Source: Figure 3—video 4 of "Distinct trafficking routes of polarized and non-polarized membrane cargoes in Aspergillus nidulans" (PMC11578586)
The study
The authors work with the filamentous fungus Aspergillus nidulans. They switch on production of fluorescently tagged plasma membrane proteins (cargoes) and film living cells to learn which internal compartments the newly made proteins pass through on their way to the cell surface.

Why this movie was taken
It is part of a set in which a cargo is filmed together with a marker of a Golgi compartment. Here the cargo is the R-SNARE SynA tagged with GFP, under a promoter repressed by glucose and switched on by moving cells to fructose; filming is after 3 h of derepression. The second label is mRFP-PHosbp, a marker of the late Golgi/trans-Golgi network. The colours are not stated for this movie; from the tags, green should be GFP-SynA and magenta mRFP-PHosbp, with overlap appearing white. Young hyphae, spinning-disc confocal; each frame is a maximal intensity projection of a deconvolved z-stack. Single merged panel. The printed clock runs from 0 to about 6 min 3 s. Scale bar 5 µm.

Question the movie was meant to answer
Where is newly made SynA relative to the late-Golgi marker, and how do the labelled structures behave over time?

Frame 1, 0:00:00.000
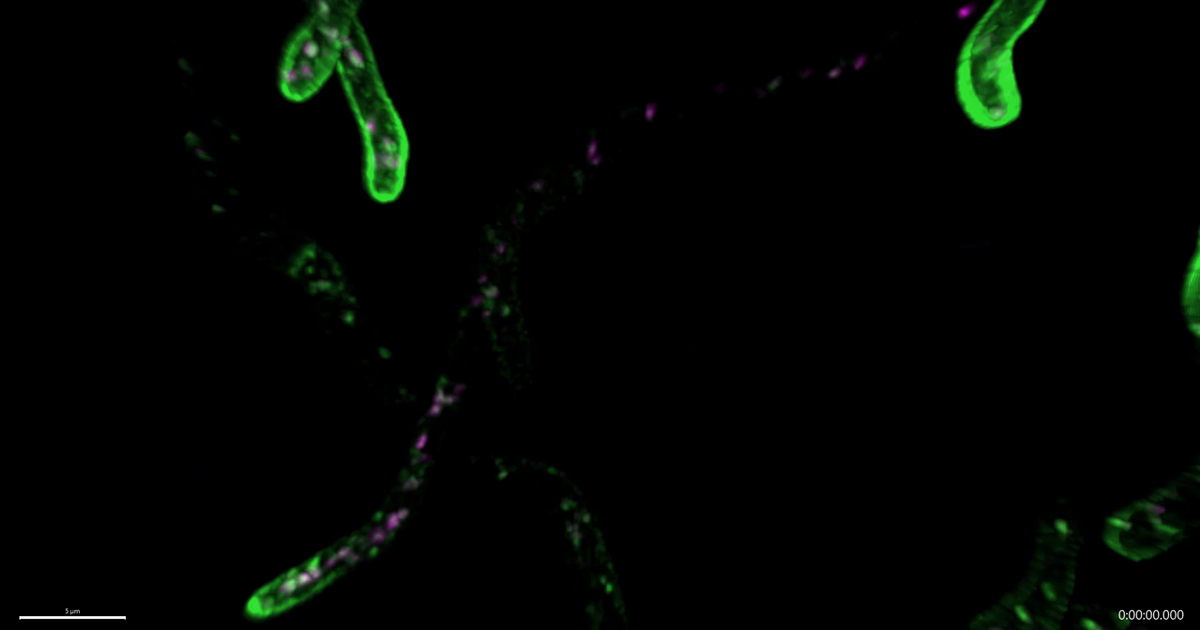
These young Aspergillus nidulans hyphae grow at their tips, where secretory vesicles deliver new membrane and wall-building enzymes. SynA is an R-SNARE that rides on such vesicles and pairs with plasma-membrane SNAREs to drive fusion. Like other membrane proteins, it is made at the ER. In this fungus the Golgi is not stacked but scattered as separate cisternae that mature from early to late, and mRFP-PHosbp marks the late ones (known to bind PI4P and Arf1 there). Fructose has relieved glucose repression of GFP-SynA, so the experiment asks whether the cargo passes through these late cisternae.

After 3 h of derepression, cargo has already reached the surface in several hyphae: GFP-SynA outlines the whole cell and is densest around some tips, as expected if exocytosis is focused there. Inside the same cells, several puncta carry both cargo and PHosbp, notably in a row behind one tip, which suggests SynA occupies late-Golgi cisternae. Other PHosbp puncta lack obvious cargo, and fainter hyphae hold mostly SynA-only puncta with little surface signal, probably because expression or focal depth differs between cells. Projection can superimpose separate structures, and SynA is also known to recycle from the surface through the late Golgi, so overlap alone cannot separate newly made from returning protein.

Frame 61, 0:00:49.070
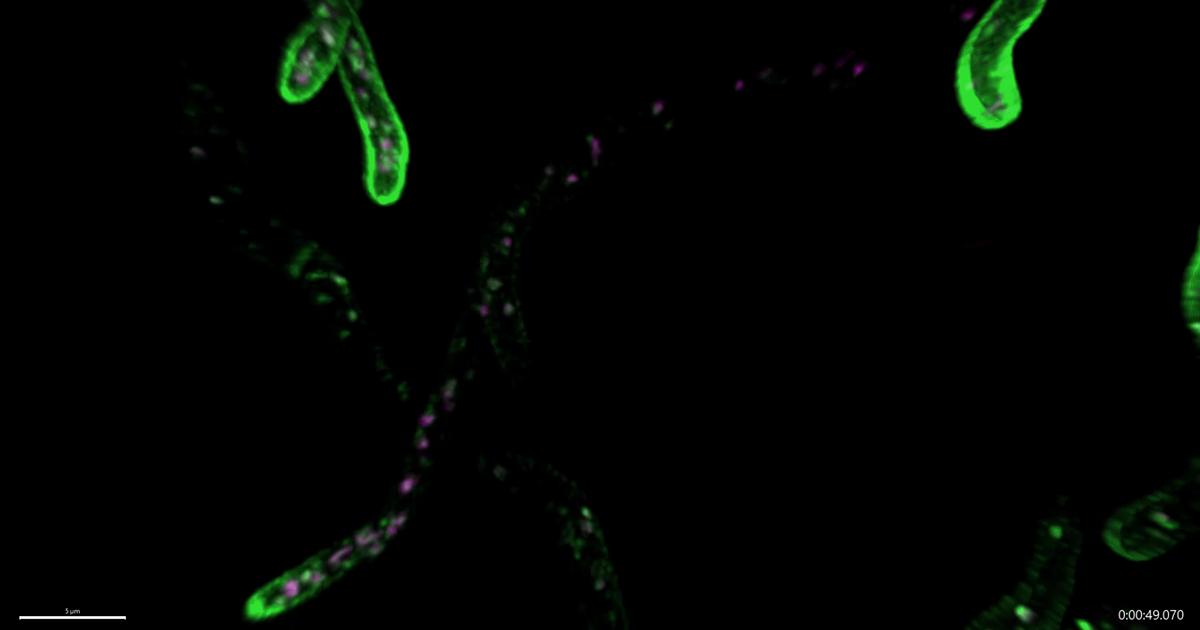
The late-Golgi cisternae in these hyphae stay nearly in place while their composition changes. In the hypha whose tip lies beside the scale bar, one cisterna well behind the tip begins dim and mixed, carrying SynA and PHosbp, then becomes PHosbp-rich within about 25 s while shifting no more than about half a micron, and stays that way. Near the tip, the mixed cisterna closest to the apex also turns PHosbp-rich by 0:49, as its SynA first rises and then falls. This is what maturation would look like if the membrane gains PI4P and Arf1, recruiting PHosbp, perhaps while SynA leaves in carriers. Departing carriers are not resolved, and a second cisterna arriving at the same spot remains possible. A mixed cluster farther back resolves into a PHosbp-rich punctum beside one richer in SynA.

Surface SynA shows no large change, so any exocytosis and endocytosis are not visibly shifting its distribution over 49 s. In a faint neighbouring hypha, SynA forms a straight band across the full width of the cell, most simply the plasma membrane of a septum. Small SynA puncta with little PHosbp rearrange beside it, and together with the band they briefly look like a ring.

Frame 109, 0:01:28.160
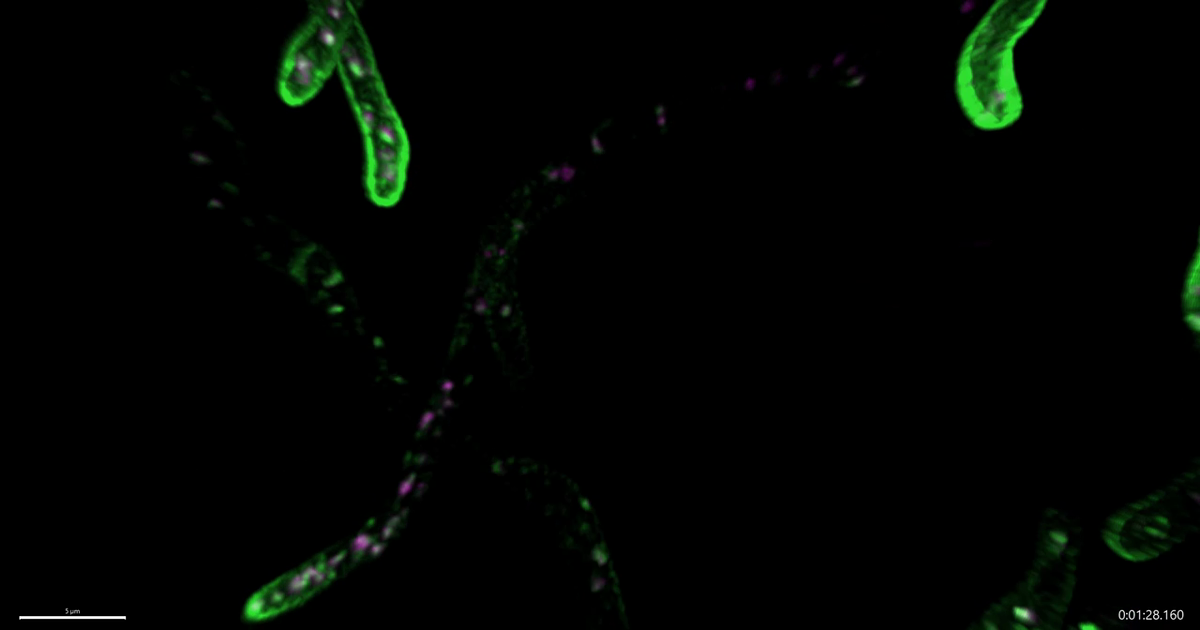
Late-Golgi identity in these hyphae appears transient and not synchronised between cisternae. In the hypha growing toward the scale bar, an elongated mixed structure well behind the tip becomes smaller and PHosbp-rich, nearly in place, like the gains described earlier. Others go the opposite way: the PHosbp-rich cisterna near that tip has turned mixed by 1:28, and one in the faint curved hypha that meets this one from behind turns mixed from about 1:09, its PHosbp weakening as its SynA rises. Loss of PHosbp while SynA remains would fit a cisterna late in its life, when falling PI4P or Arf1 releases the probe, but rising SynA also fits recycled cargo arriving or an overlapping neighbour.

A SynA-rich body about 1.7 µm behind the apex holds still until 1:08, then moves about 1 µm into the apical dome by 1:28, acquiring PHosbp signal. SynA-bearing membrane is therefore approaching the main site of exocytosis, although its fusion is not seen.

In the rear of the faint hypha, a dim SynA punctum gains PHosbp in place from about 0:40 to 1:08, so late cisternae form there too. The transverse SynA band stays fixed, as a septum should, while the puncta beside it rearrange.

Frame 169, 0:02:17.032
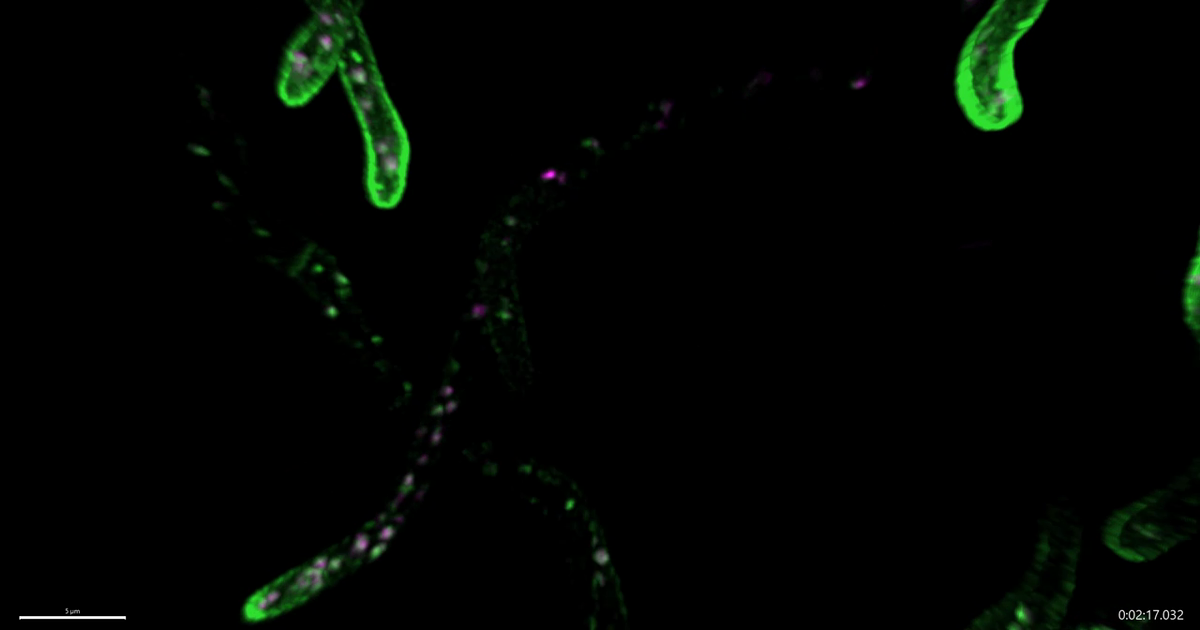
Late-Golgi membrane in these hyphae keeps gaining and losing PHosbp on its own local schedule. In the faint curved hypha that meets the scale-bar hypha from behind, two neighbouring cisternae begin dim. From about 1:47 one of them becomes PHosbp-rich, and by 2:17 it is bright and compact beside a weaker partner, its PHosbp up three- to fourfold with a shift of only about 0.2 µm. This gain probably reflects PI4P and Arf1 building up, although partial fusion of the pair would also concentrate the probe. SynA there stays low and roughly constant, so this cisterna probably received little cargo.

At the scale-bar tip, the mixed body that reached the apical dome stays just behind the apical surface, and a second one behind it becomes PHosbp-rich by about 1:57. By 2:17 the two lie close together, so late-Golgi membrane reaches to within about a micron of the apex, where short-range delivery would be easy. Farther back, several PHosbp-rich cisternae become more mixed, compatible with late maturation, recycled SynA or overlap.

In the rear of the faint hypha, the cisterna that had gained PHosbp loses it by 2:17 while SynA remains. Its septum-like SynA band stays put as puncta rearrange beside it. Surface SynA remains steady.

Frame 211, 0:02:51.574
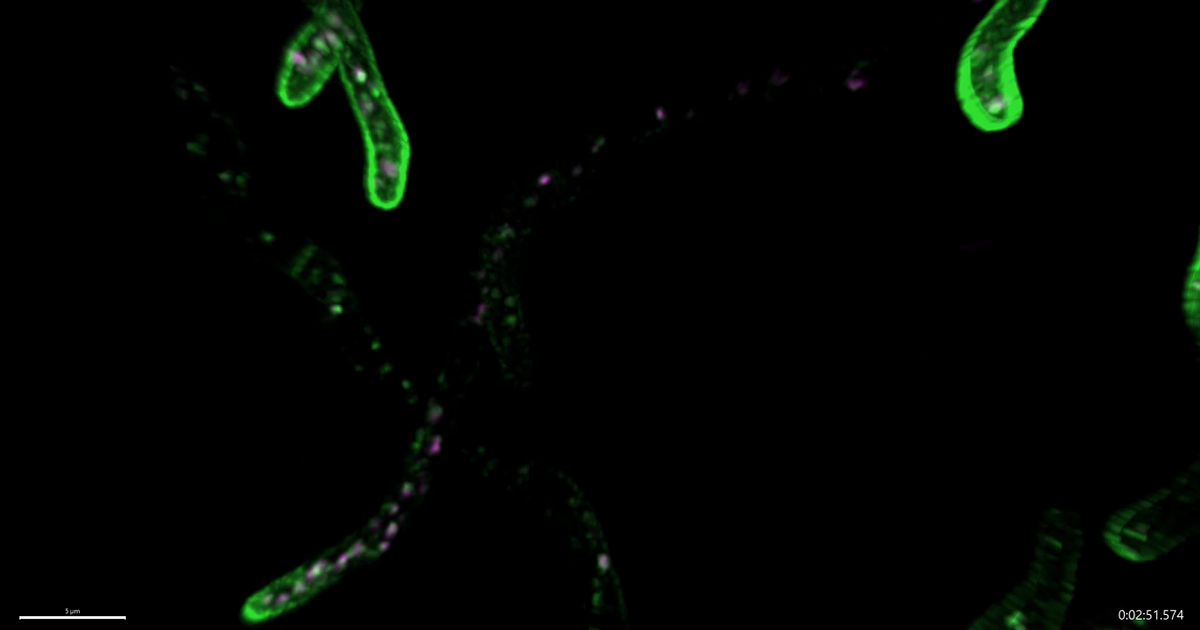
Individual late-Golgi cisternae continue to turn over in place. In the hypha growing toward the scale bar, a dim mixed structure in the narrow stretch behind the tip becomes clearly PHosbp-rich by about 2:27 to 2:41 and keeps that identity to 2:51, shifting about half a micron. This again fits a membrane acquiring PI4P and Arf1, although a PHosbp-rich neighbour could have moved in.

Alongside it, SynA without PHosbp is drawn out between about 2:32 and 2:46 into a thread some 2 µm long, which then breaks back into puncta. It may be a tubular carrier or endosome, or puncta lined up along a track; either way, part of the cargo lies on membrane that is not late Golgi.

In the faint curved hypha, the cisterna that brightened from about 1:47 now seems to be declining. Its weaker partner becomes indistinct after about 2:22, leaving fusion or dispersal equally possible. The main body stays PHosbp-rich until about 2:42, then appears paler and more mixed, although recycled SynA could also alter the balance.

In the faint hypha, the septum-like SynA band persists while puncta beside it briefly line up as an arc. Surface SynA remains steady.

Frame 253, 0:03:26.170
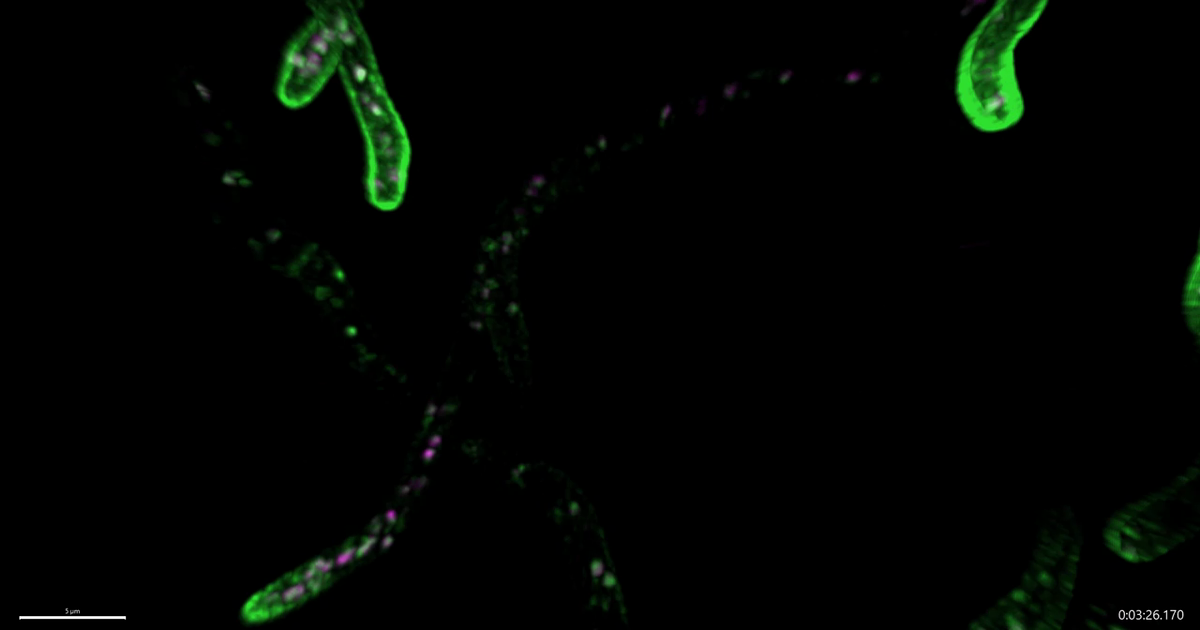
A late-Golgi cisterna completes its loss of PHosbp. In the faint curved hypha, the body that was brightest at 2:17 turns mixed by about 2:56 and SynA-rich by 3:16, having shifted about half a micron at most. PHosbp dominated there for roughly 70 s, followed by relatively more SynA, which fits a late cisterna dissolving or receiving recycled cargo.

In the rear of the faint hypha, where another cisterna gained and lost PHosbp earlier, a paired SynA structure turns weakly mixed around 2:56 to 3:26 with little displacement. PHosbp gain while SynA remains would fit cargo-bearing membrane maturing, though recycled SynA or an arriving cisterna could produce the same mixture. Beyond the septum-like band, a bright SynA punctum with a weak PHosbp tinge appears to move just over 1 µm farther from the band between 2:56 and 3:16, paling in PHosbp as it goes.

In the hypha growing toward the scale bar, one PHosbp-rich site behind the tip persists throughout and ends as two adjoining foci. In the distant thin hypha, a PHosbp punctum fades to less than half by about 3:01 to 3:11, then is bright again at nearly the same place. Fading therefore need not mean permanent loss of identity, although a successor cisterna is possible. Surface SynA remains steady.

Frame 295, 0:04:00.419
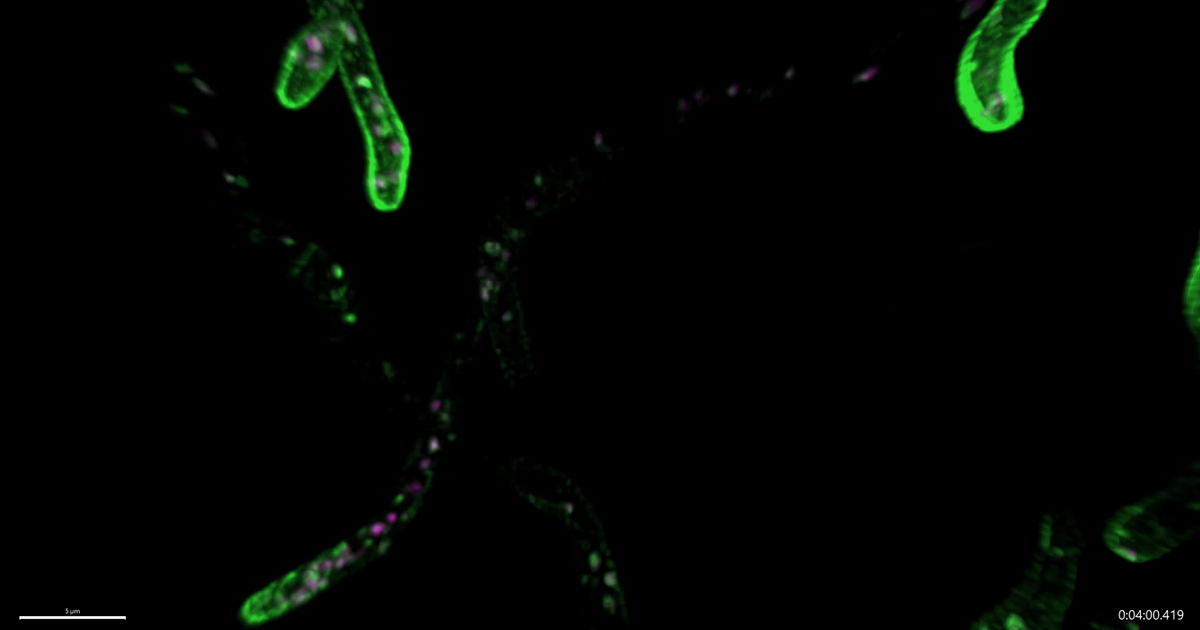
More membrane acquires late-Golgi identity in the faint hypha. In its rear stretch, a dim, mostly SynA-bearing structure turns mixed by about 3:40 and is PHosbp-tinged from 3:50, almost in place. Further forward, the mixed structure from the last note becomes compact and more strongly labelled by about 3:45, while SynA-rich membrane persists beside it. Both fit cargo-bearing cisternae recruiting PHosbp as they mature, with arrival or recycled SynA still possible.

The two brightest SynA puncta near the septum-like band behave differently: both stay without obvious PHosbp throughout, one nearly fixed and the other shifting only about half a micron. They may be earlier Golgi membranes or endosomes that are not maturing on this timescale.

In the neighbouring hypha with strong surface SynA, a PHosbp-rich spot becomes distinct along one flank behind the tip from about 3:45 and persists. A large mixed cisterna farther back holds its place but loses about a third of its PHosbp by 4:00 while SynA stays high, so gain and loss run side by side in one cell. Surface SynA remains steady.

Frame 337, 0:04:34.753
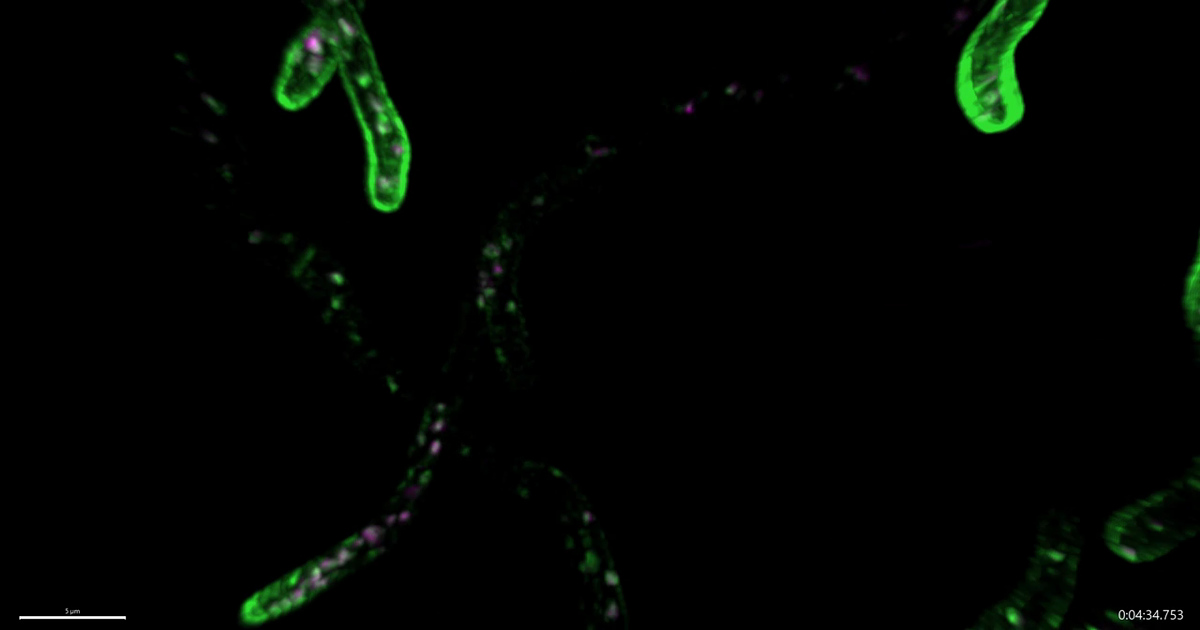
Neighbouring late-Golgi cisternae pass through gain and loss of PHosbp out of phase, now visible side by side in the narrow stretch of the hypha growing toward the scale bar. The rearmost begins PHosbp-rich, fades from about 4:15, and by 4:34 only SynA is evident there. The next begins SynA-rich, turns mixed by 4:10–4:20 and ends PHosbp-tinged. A third becomes PHosbp-rich by 4:05, holds until 4:25, then looks paler. Just ahead, a PHosbp-rich punctum turns mixed, then SynA-rich by 4:20. All shift by no more than about half a micron, so local PI4P/Arf1 cycling explains this better than traffic along the hypha, although SynA-bearing membranes could replace fading cisternae.

Nearer the tip, two PHosbp-rich cisternae merge in outline at 4:10 but are distinct again by 4:20, which suggests contact or overlap rather than lasting fusion.

In the faint hypha, the SynA punctum I called non-maturing looks paler at 4:34, perhaps first PHosbp recruitment, while its companion breaks up or rearranges. Surface SynA remains steady.

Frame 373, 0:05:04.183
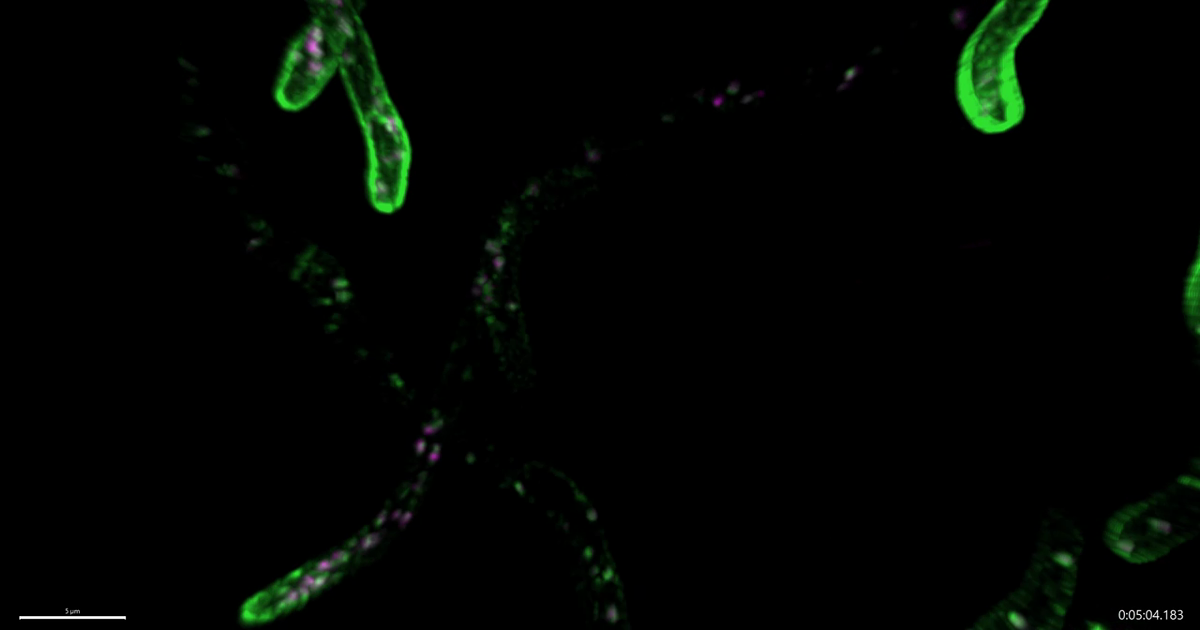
Late-Golgi membrane keeps building in the hypha growing toward the scale bar. In its narrow stretch, the mixed and PHosbp-tinged structures of the last note give way to a tight group of PHosbp-rich foci by about 4:54–5:04, with SynA-rich membrane still beside them. This fits SynA-bearing cisternae recruiting PHosbp as they mature, although neighbours may have converged. Closer to the tip, a large PHosbp-rich cisterna becomes paler and mixed, again out of phase.

In the faint hypha, the SynA punctum that had begun to pale and a second one closer to it than its fading former companion draw together, from roughly 1.2 to 0.6 µm. Both carry at most a faint PHosbp tinge, which does not increase, so late recruitment there is doubtful.

Not all late Golgi stays in place: in the distant thin hypha, a PHosbp-rich punctum moves about 1.4 µm toward mixed neighbours, mostly by 4:54, probably slow cisternal drift, since motor-driven carriers are usually much faster. Surface SynA remains steady.

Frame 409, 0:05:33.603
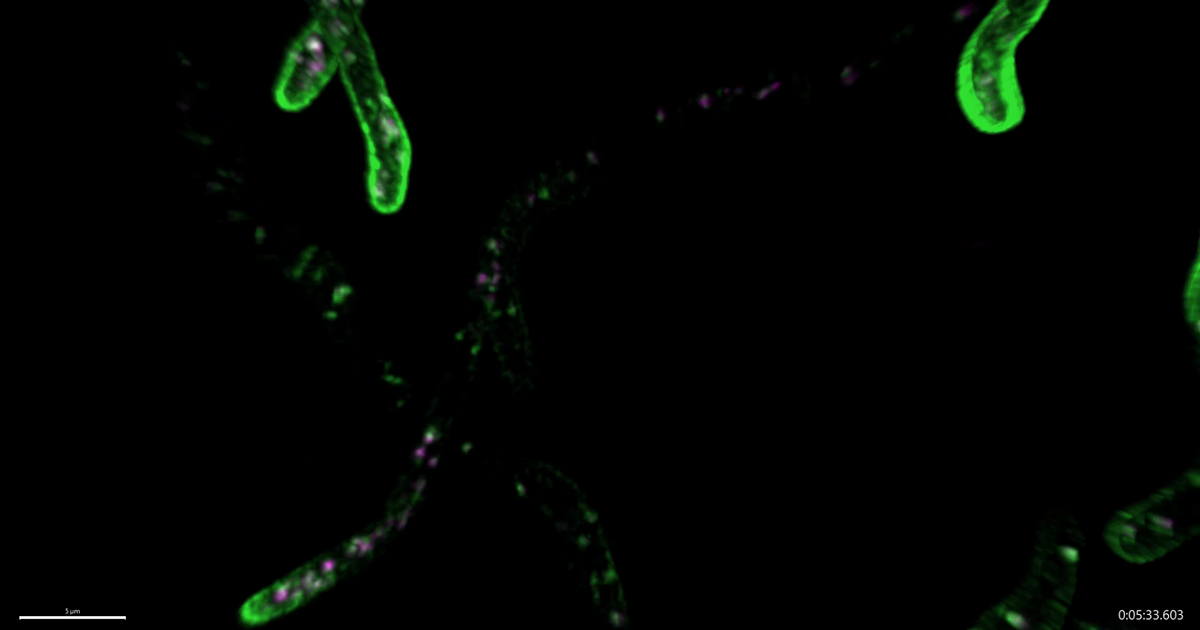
Late-Golgi cisternae keep shifting between PHosbp-rich and mixed states out of phase. In the short branch beside the strongly surface-labelled hypha, a PHosbp-rich cisterna stays in place but turns paler from about 5:19 and is clearly mixed with SynA by 5:33. In the narrow stretch of the hypha growing toward the scale bar, the rearmost of three grouped foci does the same from about 5:19, while its two neighbours stay PHosbp-rich. Both fit late cisternae losing PI4P or Arf1 or receiving recycled SynA; for the grouped focus, adjacent SynA membrane may simply overlap it. Near that tip the change runs the other way: a mixed cisterna about 2 µm behind the apex becomes large and PHosbp-rich between about 5:09 and 5:23, while a compact PHosbp-rich one behind it holds its position and identity throughout.

In the faint hypha, the two SynA puncta beyond the septum-like band separate slightly around 5:14, then join by 5:19 to 5:23 and remain one larger, irregular body, through fusion or stable tethering. It is only weakly PHosbp-tinged, so recruitment there has not clearly advanced. Surface SynA remains steady.

